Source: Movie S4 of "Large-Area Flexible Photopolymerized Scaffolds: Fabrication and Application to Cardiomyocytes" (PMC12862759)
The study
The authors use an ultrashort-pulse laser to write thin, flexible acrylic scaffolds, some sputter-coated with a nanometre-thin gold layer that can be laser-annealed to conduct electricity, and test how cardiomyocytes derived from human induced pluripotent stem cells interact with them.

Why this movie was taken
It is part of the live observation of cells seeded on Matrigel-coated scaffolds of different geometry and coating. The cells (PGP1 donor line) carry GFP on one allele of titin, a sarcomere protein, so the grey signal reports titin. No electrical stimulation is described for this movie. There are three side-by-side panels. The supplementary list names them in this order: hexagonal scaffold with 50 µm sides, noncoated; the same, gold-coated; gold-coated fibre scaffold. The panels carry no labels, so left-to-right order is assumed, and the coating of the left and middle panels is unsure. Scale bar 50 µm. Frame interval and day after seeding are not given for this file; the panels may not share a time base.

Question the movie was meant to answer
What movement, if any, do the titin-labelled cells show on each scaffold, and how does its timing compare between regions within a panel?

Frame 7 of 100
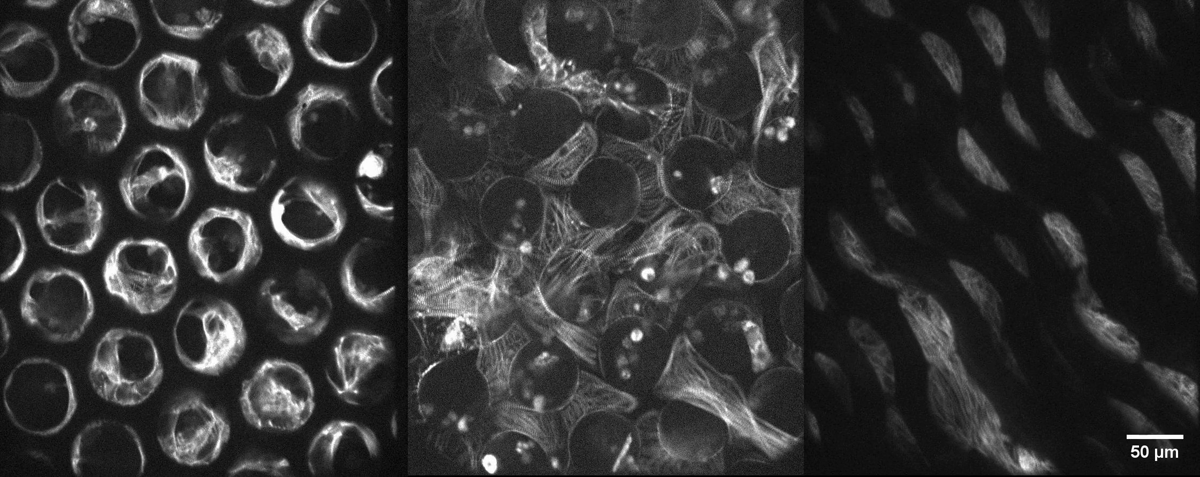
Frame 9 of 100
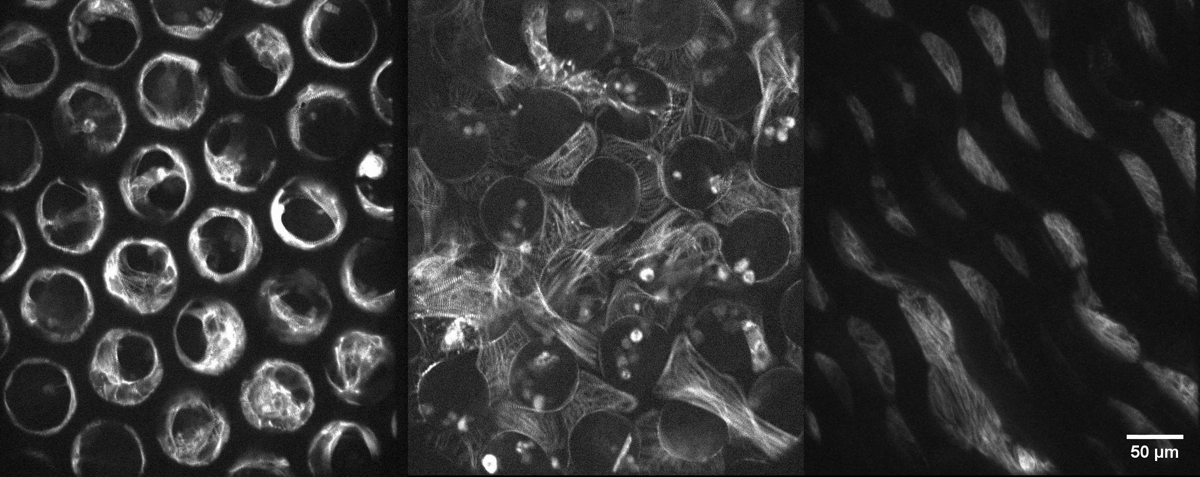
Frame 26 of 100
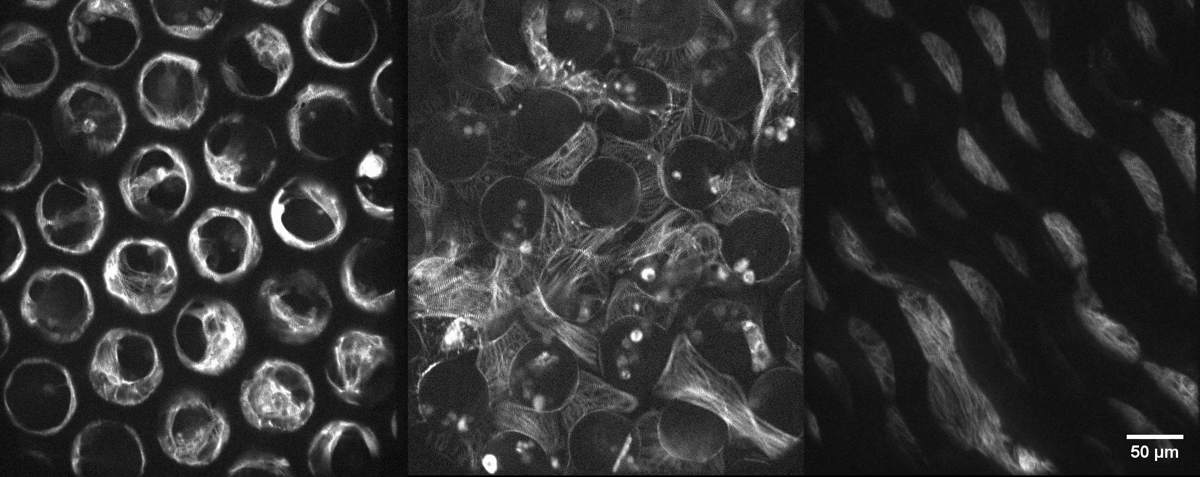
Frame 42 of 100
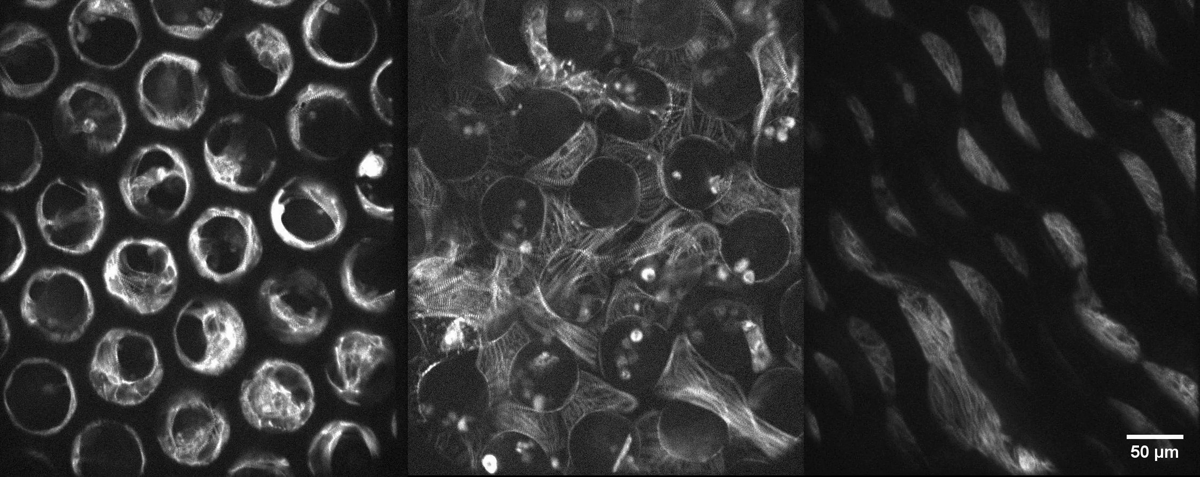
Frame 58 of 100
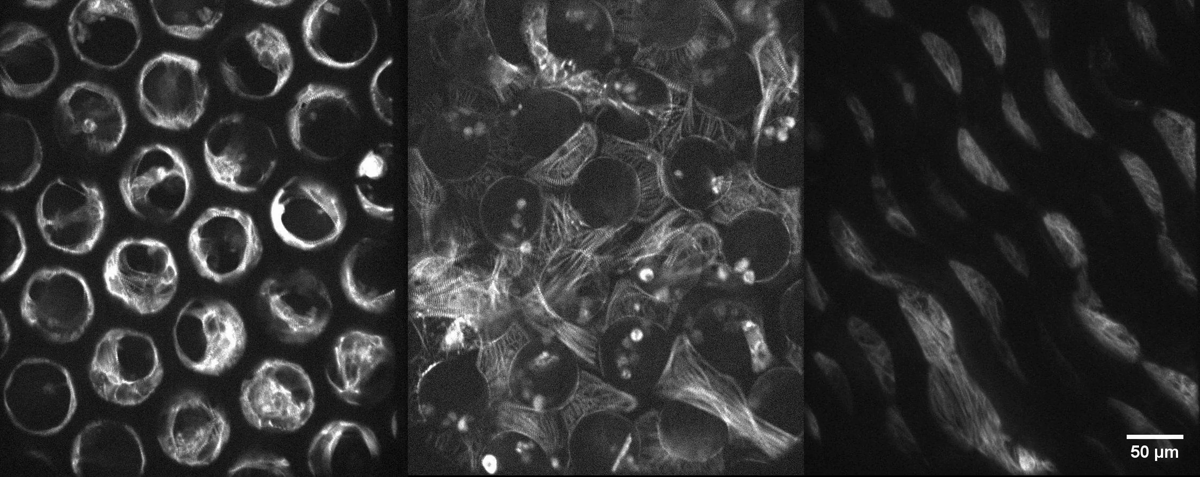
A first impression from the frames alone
The broad cell's border moves in two phases at each beat: signal gathers on the inner side, then the border shifts outward. Frames: in the kymograph, the first frame of each of the eight beats (7, 20, 33, 45, 58, 70, 82, 95) shows titin signal rising inside the cell and on the inner side of the bright border band. In the next frame the band is displaced outward, past its resting place, and then it returns. The outward part looks weak at 59 and stronger at 34 and 46. The sampled line runs roughly across the main myofibril direction, so this is largely a transverse movement. Established: a cell shortening along its myofibrils at near-constant volume must widen or thicken. Inference: the outward phase could be transverse bulging, a late pull by tissue below, or sequential activation of two bundles. Different beat phases at sampling could explain why its size varies. Raster-scan lag alone is an unlikely cause, since the cell covers a small part of the frame height.

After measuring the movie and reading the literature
One end of a heart cell reverses mid-beat
In one heart cell of one recording, a strand at the cell's right end moved inward and then past its resting place in the other direction at each of eight beats, possibly because joined tissue contracts a fraction of a frame later.

What cannot be tested comes first. The file has no calcium, voltage or force signal, and titin striations are about 2.2 pixels apart, so neither the cause of the motion nor stretch of the cell can be measured.

What is seen concerns one cell and eight beats. The first reader described a border that gathers signal inward and then steps outward. The two-phase band actually lies at the cell's right end, on a bright clump and diagonal strand. There the strand's horizontal motion is inward in the first frame and outward past rest in the second, in 8 of 8 beats; along its main axis both signs appear in 7 of 8. The excursions are about 1 px and 1.3 px at 0.89 µm per pixel. Folded by independent beat timing, all eight beats form one curve with a negative and a positive lobe, so the reader's own refuting test is failed. The nearby right-end landmark reverses horizontally in only 5 of 8, the clump in none. The pore-facing edge reverses weakly, in 5 of 8, by at most 0.5 px.

The best explanation is out-of-step contraction of joined tissue. The early movement runs along the myofibrils, and the late movement heads for a junction to the lower right. The cell's left interior is earlier than seven of eight other tested regions in every beat, and than the eighth in 7 of 8. Several results weaken this. Nearly everything lags, so lag does not pick out a puller; the junction lags least among nearby tissue; the visible bundle to the right does not move as a puller should. The interior is still 16-33% brighter while the end lies outward, so displacement, not re-stretch, is shown. The cell's left focus moves away from it. Yielding of the cell's own end sarcomeres remains open. Transverse bulging could add the small edge motion, but comes too late to explain the strand.

Such reversals are rare but above a null of zero: 5 of 97 moving blocks in this panel, 5 of 210 in the left panel, 12 of 727 in Movie S5. They occur on non-coated scaffolds too, so nothing ties them to gold. Their cause was not examined.

The paper calls the cultures synchronous, plots only direction-free full-field motion and cautions about frame rate; other figures and the supplement show nothing of this. Multiphasic motion from unequal coupled cells is already known in hiPSC-cardiomyocyte monolayers on rigid substrates (PMC9299844). What remains new is one small example on a scaffold.

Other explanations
1. Early yielding or relaxation of the cell's own right-end sarcomeres, or a second bundle near x 495 belonging to the same cell. Not excluded; end striations are unresolved. About 20%.

2. Transverse bulging at constant volume. For: the pore edge does go inward then outward, significantly in 5 of 8 beats. Against: the outward part is at most 0.5 px and comes after the strongest shortening, when bulging should be greatest, and the main early motion is along the myofibrils. About 10%; it may explain the edge but not the strand.

3. Out-of-plane tilt, focus or brightness change alone. Brightness does rise, and part of the inner 'gathering' may be focus or thickening. Against: intensity-normalised tracking gives both signs at correlation 0.94 for the strand (0.85-0.88 for the right end). About 6%.

4. Camera, exposure or compression artefact. Against: spinning disk named for the scaffold imaging, static controls, null of 0 reversing blocks, one folded curve. About 2%.

5. Passive elastic overshoot. Against: the late displacement is as large as the early one and returns without ringing. About 2%.

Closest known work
Nearest: PMC9299844 (J Physiol 2021; opened, passages read). hiPSC-CM monolayers on rigid glass or plastic show multiphasic contraction profiles despite identical action potentials; in their model, cells with high calcium shorten and stretch neighbours, then are stretched back within one beat. Same: multiphasic local motion, attributed there to cell-to-cell heterogeneity. Left as new: only the setting, namely a repeated reversal at one end of one titin-labelled cell on a gold-coated porous acrylic scaffold, plus rare reversing blocks elsewhere.

PMC13574337 (eLife 2026; opened): sarcomere tug-of-war and popping within myofibrils, largely stochastic. Here the motion repeats at every beat and lies between regions.

PMC7511828 (2020; opened): motion vectors in hiPSC-CM sheets, contraction from multiple sites, possible passive stretch; sheet scale.

PMC10716988 (abstract only): early shortening then rebound stretch in dyssynchronous ventricles; organ scale.

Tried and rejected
- A first tracker locked at zero because its starting simplex was too small; redone.
- Dense flow: a check returned no output; in a check noise reached 1-2 px, so its counts were discarded. Gated block tracking replaced it and was given all 8 middle-panel beats and a rest-frame null.
- Sarcomere spacing during contraction: at the pixel limit, not interpreted.
- Rightward pull by the x 530-570 bundle: not supported by vectors.
- My earlier statement that the pore edge is essentially one-phase was too strong: it reverses weakly in 5 of 8 beats.
- Timing as proof of a specific puller: rejected, since nearly every region lags.

